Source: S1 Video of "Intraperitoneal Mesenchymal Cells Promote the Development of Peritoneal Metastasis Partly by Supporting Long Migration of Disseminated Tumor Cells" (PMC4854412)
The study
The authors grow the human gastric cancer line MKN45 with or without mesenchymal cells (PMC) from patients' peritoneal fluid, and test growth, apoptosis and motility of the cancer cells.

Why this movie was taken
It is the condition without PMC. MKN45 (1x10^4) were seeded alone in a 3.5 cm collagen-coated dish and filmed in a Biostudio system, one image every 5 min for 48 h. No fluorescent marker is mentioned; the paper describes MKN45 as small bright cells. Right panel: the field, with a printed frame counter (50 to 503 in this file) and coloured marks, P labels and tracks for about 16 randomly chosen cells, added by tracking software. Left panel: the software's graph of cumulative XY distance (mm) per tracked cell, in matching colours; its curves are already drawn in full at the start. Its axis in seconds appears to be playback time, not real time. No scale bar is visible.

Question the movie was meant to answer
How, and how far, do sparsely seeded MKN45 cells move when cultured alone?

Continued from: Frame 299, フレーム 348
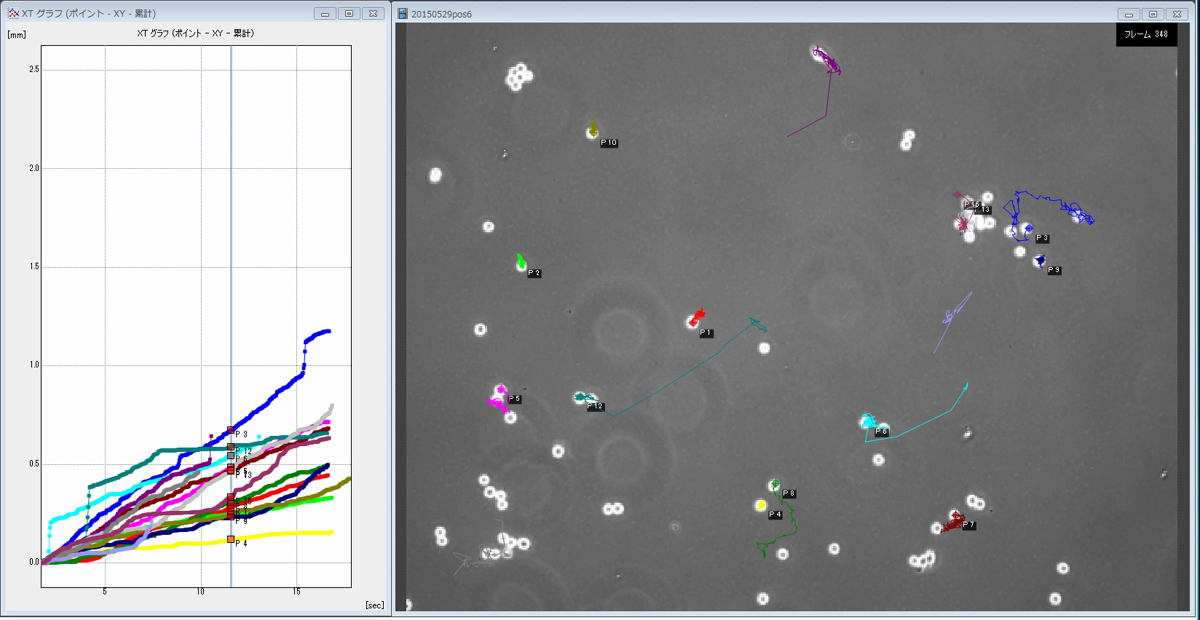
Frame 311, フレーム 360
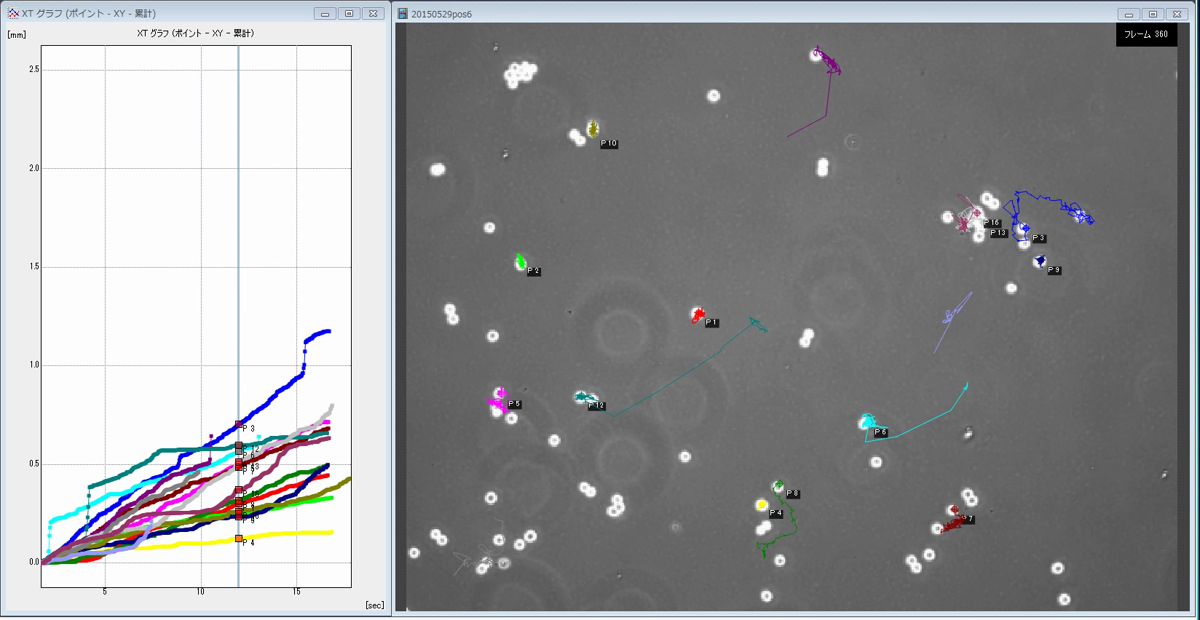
A common force is now sweeping loose MKN45 cells past attached ones, and this hour gives its clearest measure. A doublet starting between P10 and P16 and several single cells all head toward the P2 and P5 side at about 0.16 mm per 10 minutes, and crossings are more frequent than in earlier intervals. That is about a cell diameter per minute, far faster than carcinoma cells usually crawl. Singles and doublets share one heading and similar speed while P1, P2, P9 and P12 barely move, so flow of the medium, or cells rolling down a slightly tilted dish, probably supplies the force rather than actin-driven traction.

Some carried cells touch down: two appear beside P10 and two beneath P4 near the end, too quickly for division to explain. Gained neighbours are therefore weaker evidence of division than I earlier suggested. P6 loses its close neighbour but stays put.

The P16 group loosens further, with one cell standing apart, and P16 shifts within it. P3 edges only slightly and remains round.

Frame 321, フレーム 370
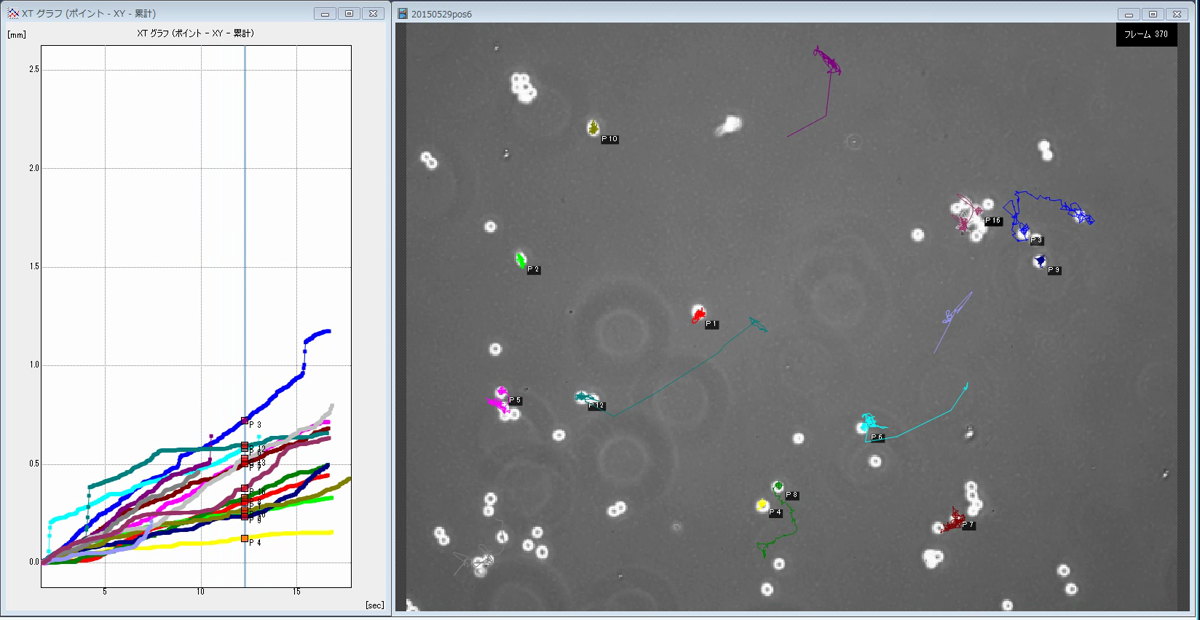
Loose MKN45 cells keep being carried over these 50 minutes, and another weakly held one lets go. The cell left at P11's old site when its partners broke away holds for most of the interval. At frame 369 its site is empty and a single cell lies about 50 µm away; 5 min later a smeared group caught mid-movement lies about 0.14 mm from the site, on the path P11 took. This cell leaves without visibly doubling, so division is not the only route to detachment.

My earlier touchdowns beside P10 and beneath P4 were brief contacts, not attachment: P10's pair leaves within about 10 minutes, and P4's is gone by the end. A cell touching P2 also soon moves on, so contact alone rarely builds a lasting grip or cell-cell junction.

The chain below P12 shrinks to a pair, while P7's neighbours form a longer row, by arrival or division. The upper-left group repacks without dispersing. P1, P2, P4, P9, P10 and P12 barely move, and P3 and P6 only shift slightly, so no crawling is evident.

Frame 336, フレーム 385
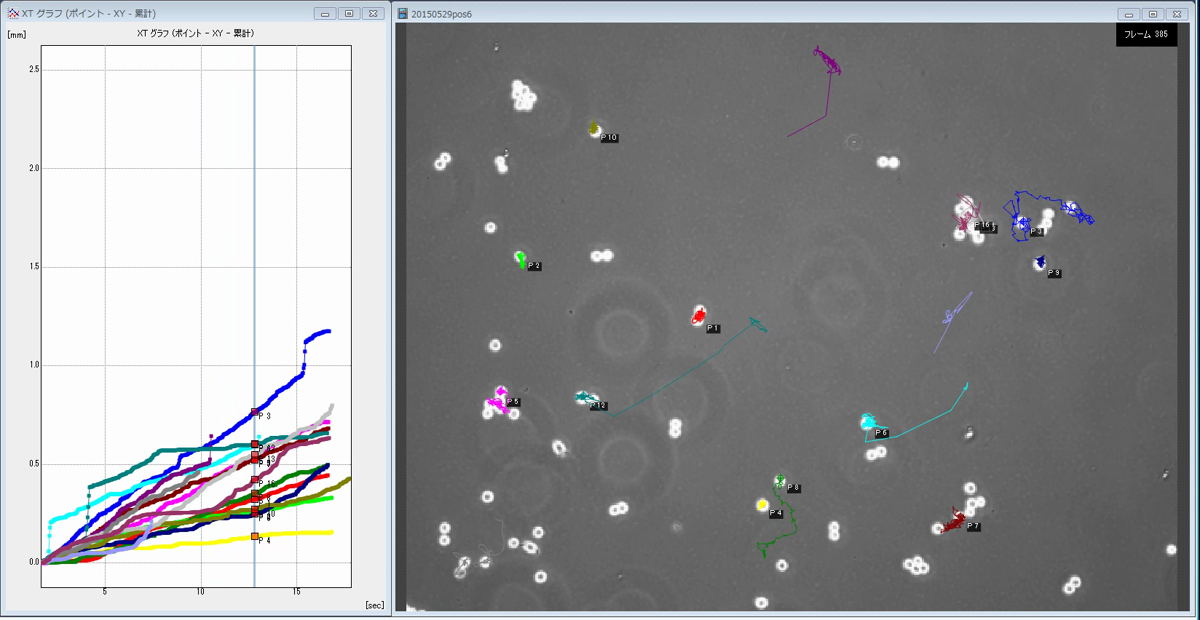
The medium still carries loose MKN45 cells between attached ones, and one doublet over this 75 min illustrates how little a touch changes. It meets P9, slides around it, leaves within about 10 minutes and then crosses above P6 at about 0.2 mm per 10 minutes, ending nearly half a millimetre from P9. P9 stays put, so the brief contact did not hold the doublet. A separate single cell, carried in from below P9, does stick: it joins the lone cell beneath P6 and makes a pair there by capture. Two other cells cross above P1 and close on each other from about 45 µm until they touch, so pairs can also form in transit.

P1 becomes a touching pair around frame 373, probably by division as a passing cell goes by and moves on; the pair stays, so dividing does not always cost a cell its place.

The P16 group pulls closer together, and P16 and P13 end almost side by side. Weak cohesion or nudging could repack it; active contraction cannot be excluded. New cells touch P3 at the end, but earlier touchdowns rarely lasted. P3 shifts only about a cell diameter, and P2, P4, P10 and P12 barely move, so sustained traction is still missing.

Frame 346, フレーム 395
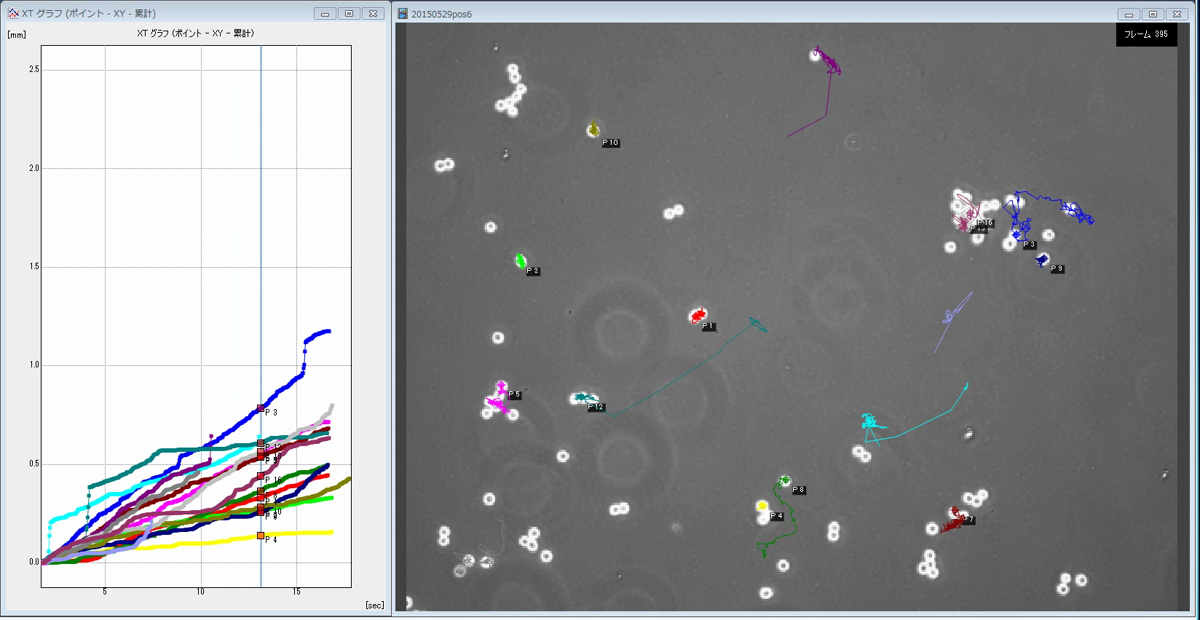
P6, which had held near one site since its early jump, is now lost, and once more just after doubling. Over these 50 min it stays put while the doublet beneath it swings closer. Around frame 390 P6 widens into a pair with no cell seen arriving; within about 10 min both halves shift roughly two cell diameters to that doublet's side, and an image later they are gone, with a pair, probably theirs, a little farther along the usual heading. The doublet remains, so P6's grip failed in minutes while a recent arrival kept hold. Division probably weakened P6's hold; drag or a nudge could have completed the release. Long residence evidently need not mean firm attachment.

Some carried cells do lodge: a doublet drifts about 0.3 mm from right of P10 toward P1, then holds for roughly half an hour. Cells arriving around P3 nearly bridge it to the P16 group, growth too fast for division alone. P3 shifts about a cell diameter amid them.

The upper-left cluster loosens into a branched chain, again showing slipping contacts. P1, P2, P9, P10 and P12 barely move.

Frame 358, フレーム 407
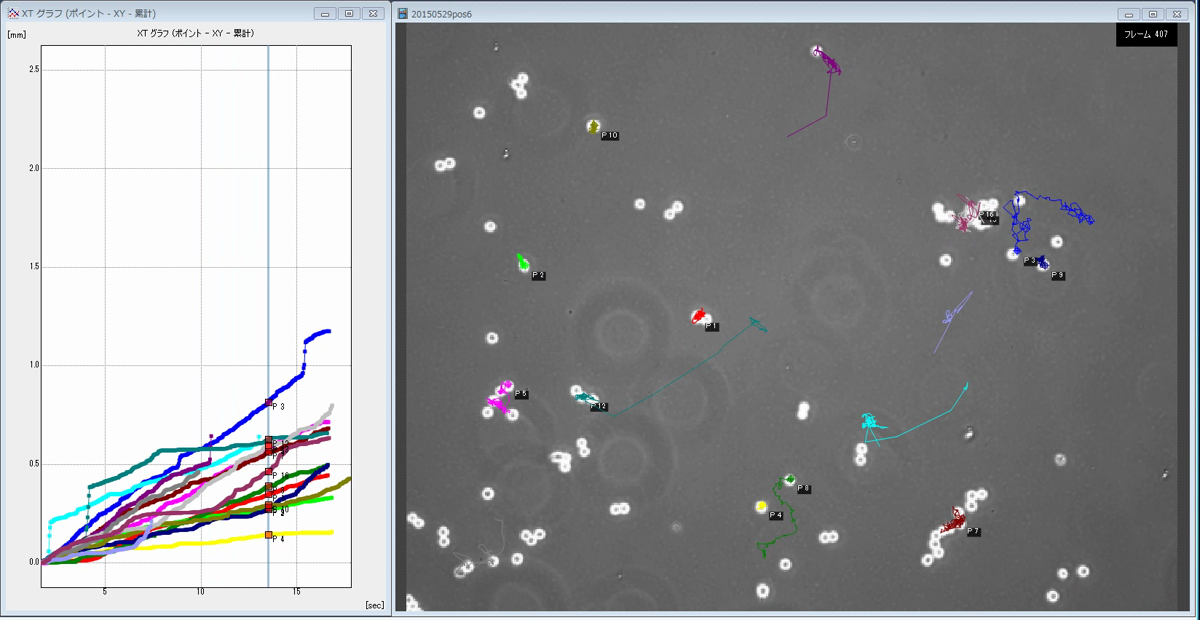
Flow of the medium carries at least four MKN45 doublets in succession across the space between P9 and P12 during this hour, along much the same route. Each covers about 0.15 to 0.2 mm per 10 minutes, the pace measured earlier, but a faster one closes on the pair ahead. Contact with the collagen or height in the flow may set each speed. The doublets stay joined in transit, so cohesion within a pair can outlast grip on collagen. Many could be recent sisters freed around mitotic rounding, though no division is seen.

Carriage redistributes cells. The upper-left chain falls from about eight cells to four plus a separate single, and P4 and P3 lose neighbours. Several cells gather around the lone cell below P12, too fast for division, and P7's row lengthens as nearby cells join. The doublet beside P6's old site merely swivels. P3 shifts about a cell diameter, while P1, P2, P4, P10 and P12 barely move.

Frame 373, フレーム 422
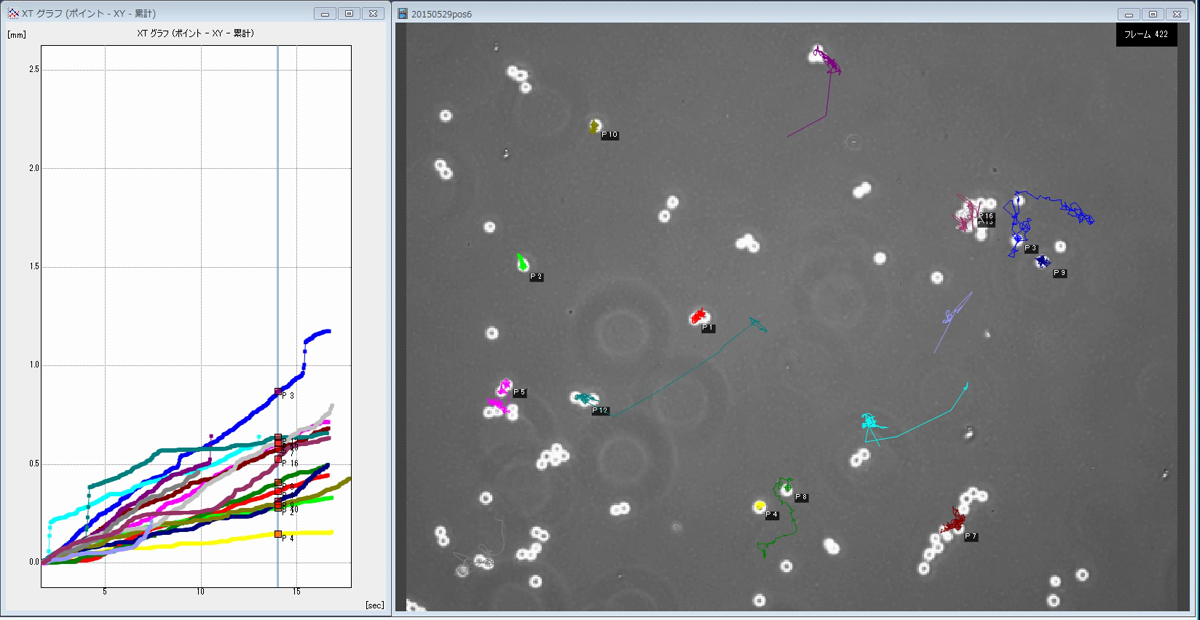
The P16 group sheds part of itself over these 75 min, showing that contacts within an MKN45 cluster can fail before those inside a smaller unit. About three cells leave its edge, and a compact group, probably the same cells, drifts below P16 and then toward P1, covering roughly 0.28 mm in about 15 min. It then holds for some 40 min. The speed again fits passive carriage rather than crawling, and the cohesive trio lodges where many singles do not. Near the end, a doublet and a single cell pass by at about 0.2 mm per 10 min, while the trio stays put, so its grip, though perhaps temporary, resists that flow.

The single cell below the P16 group behaves differently, shifting only about 25 µm, gradually. That speed is compatible with active motility, but the cell stays round with no visible lamella, so slow rolling is equally possible. P3 moves about a cell diameter and P16 shifts within its remaining cluster, while P1, P2, P4, P9, P10 and P12 barely move.

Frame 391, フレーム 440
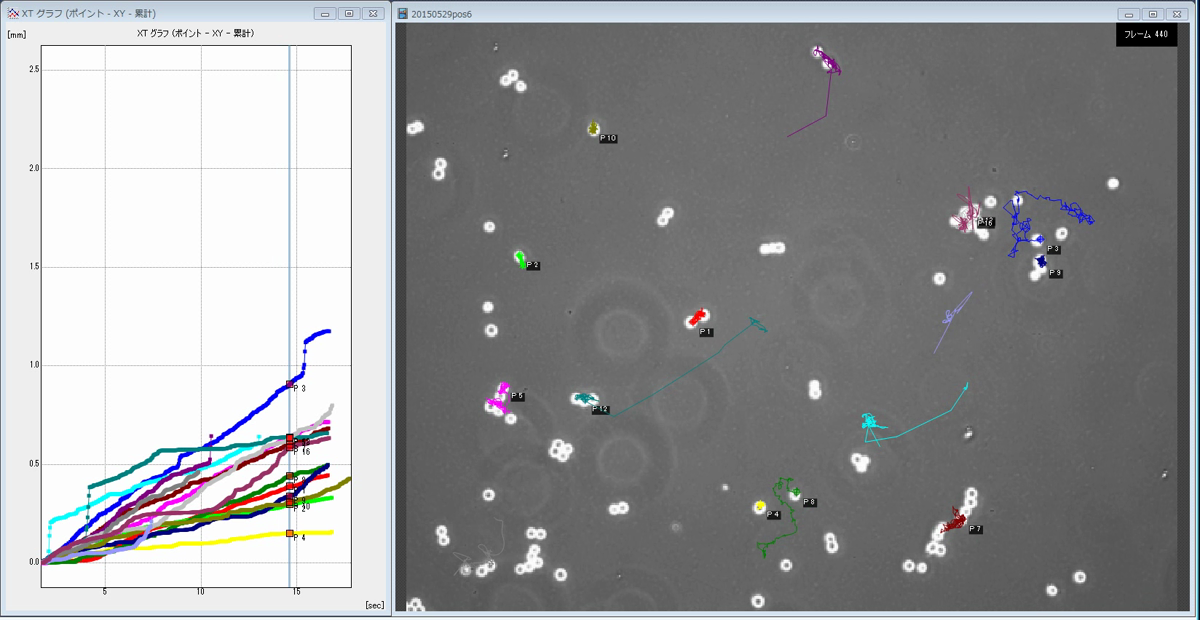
P3 now gives another hint of active motility, its strongest since it spread as a spindle and divided. Over these 90 min it shifts about 35 µm toward P9's side, little by little and almost straight, since its path length grows by about the same amount. The heading opposes the flow that carries loose cells, while P9 beside it stays put. P3 remains round without a visible lamella, however, and the trio above P1 also edges about 30 to 40 µm the same way while unfolding into a row, so slow local drift or rolling remains possible.

Meanwhile at least two doublets pass in turn below P9 toward P4 at about 0.16 mm per 10 min. Some cells carried past P9 lodge beneath it for at least half an hour. The doublet near P6's old site becomes a trio with no arrival seen, so division is plausible. P7's lower chain breaks off, then partly rejoins, again showing reversible contacts.

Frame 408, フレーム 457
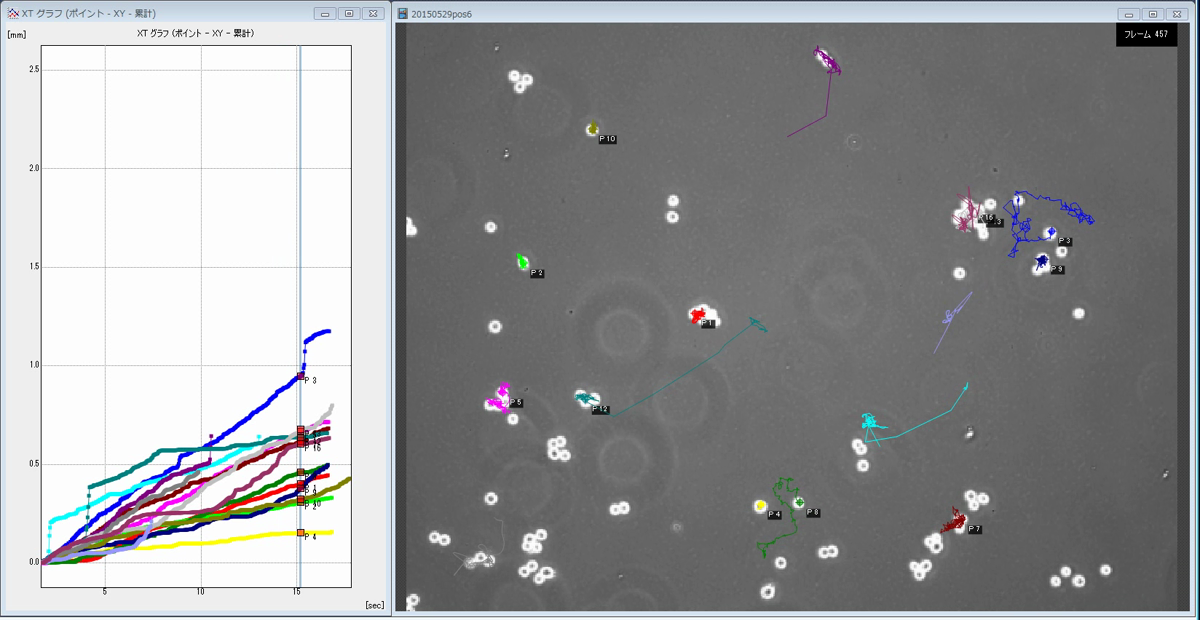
Loosely held MKN45 cells can trade their grip on collagen for contact with other cells. Above P1, the trio that I took to have lodged swivels in place, then leaves within about 10 to 15 min. A group appears against P1 at the same time and is still there some 40 min later. It is probably that trio, carried roughly 0.15 mm by the medium. P1 stays near its site, so its growth comes from capture rather than division.

P3 keeps edging in its previous direction, by about a cell diameter. The single cell below P16 shifts about 30 µm gradually the same way, which weakens my case for active motility in P3: slow shared drift or rolling now fits at least as well, and both stay round.

Elsewhere contacts slip. The trio beside P6's old site unfolds into a row and one cell separates, and the row at P7 fragments. A doublet and a single cell ride the familiar flow past them. P2, P4, P10 and P12 barely move.

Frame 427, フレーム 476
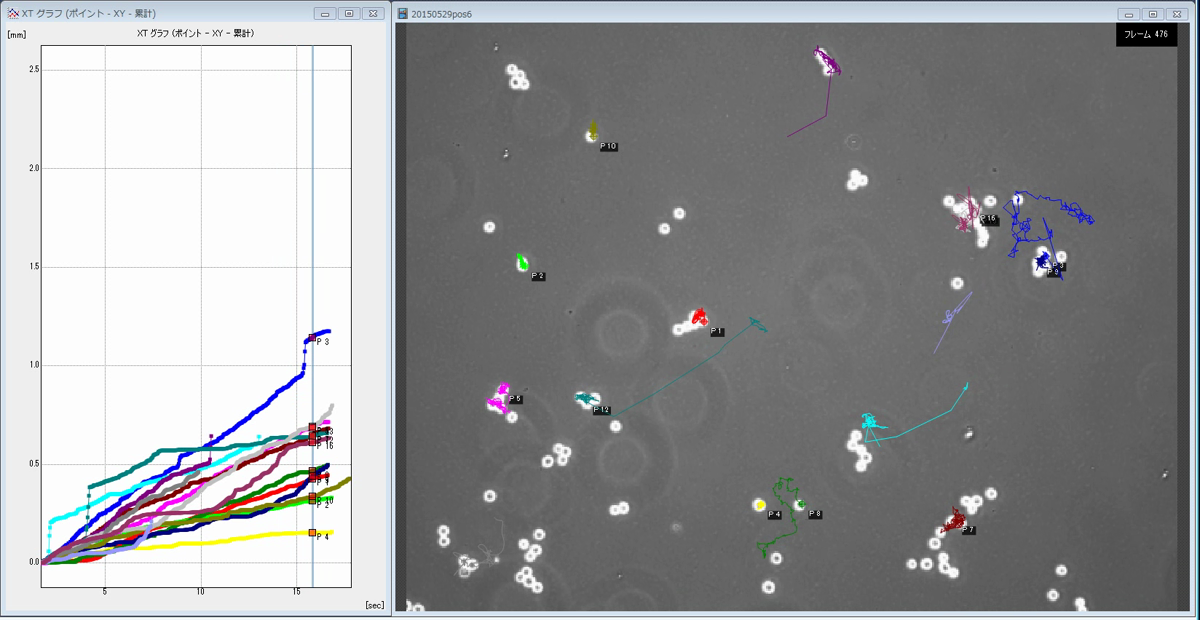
P3 loses its place abruptly, and a doubling again seems to come first. After at most small shifts it lengthens and becomes two- or three-lobed around frame 463; one image later its spot is empty and a doublet lies just beyond P9. Another image later extra cells sit against P9, some 50 µm from P3's spot, where the tracker now marks P3. Its path length jumps by about 0.15 mm because the track overshoots P9 in a straight line and doubles back. Division followed by release and capture fits this, but a collision, or the tracker briefly following a passing cell, could explain it too, so even P3's identity is uncertain. Either way, this step should not count as active motility.

Capture recurs: a single cell passes near P6's old site, and the trio there has a fourth member about 15 min later. Arrival therefore fits at least as well as division. The group held by P1 swings around it into a row while P1 keeps its place, so junctions pivot without breaking. P7's upper neighbours also gain a cell and reach P7. P2, P4, P9 and P12 barely move, still round on collagen.

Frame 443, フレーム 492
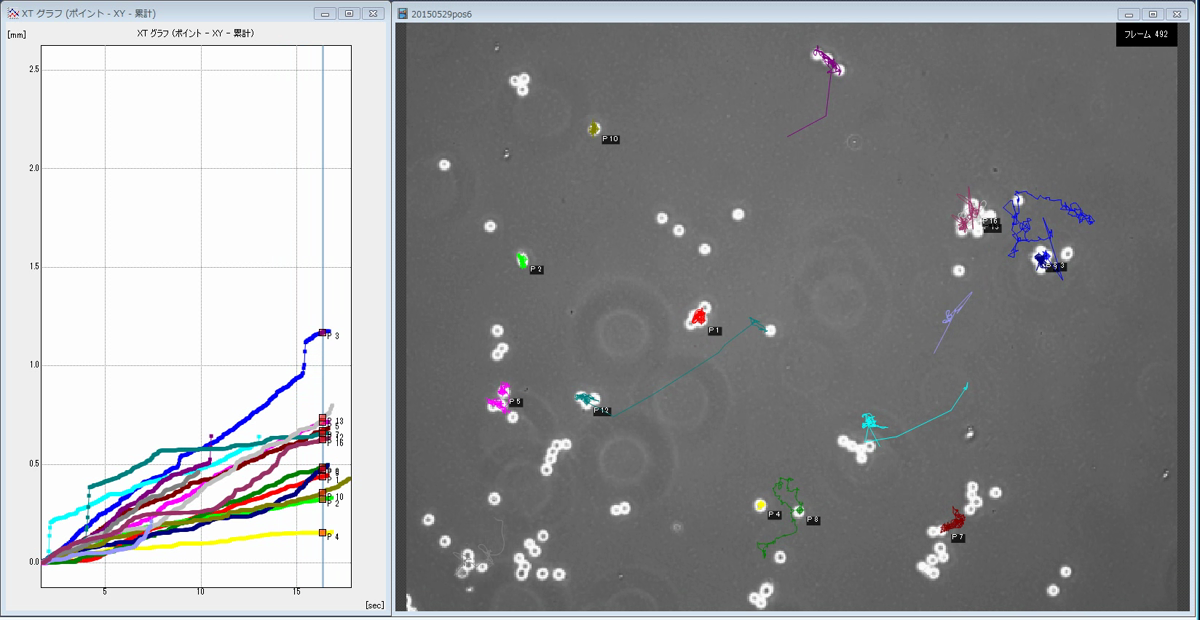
Over these 80 min the medium again carries MKN45 cells in groups, and grip on the collagen decides which stay. A clump of several cells enters beyond P9, brushes the group at P6's old site and then P4 and P8, and travels on, roughly 0.8 mm in about half an hour. That is about 0.27 mm per 10 min, faster than most singles and doublets earlier. The clump stays together while passing, and P4, P8 and the group keep their places, so contact between cells holds better within the clump than between it and what it meets. A trio instead lodges between P2 and P5 and holds for nearly an hour, unfolding into a row as its contacts pivot.

The chain below P12 gains a cell as the single next to it vanishes, so capture fits better than division. P7's lower neighbours dwindle, and P1's companions swing around it without dislodging it.

P3 stays near P9 and adds little path length, supporting contact or renewed grip after its abrupt relocation. P2, P10 and P12 barely move, and no cell shows a visible lamella.

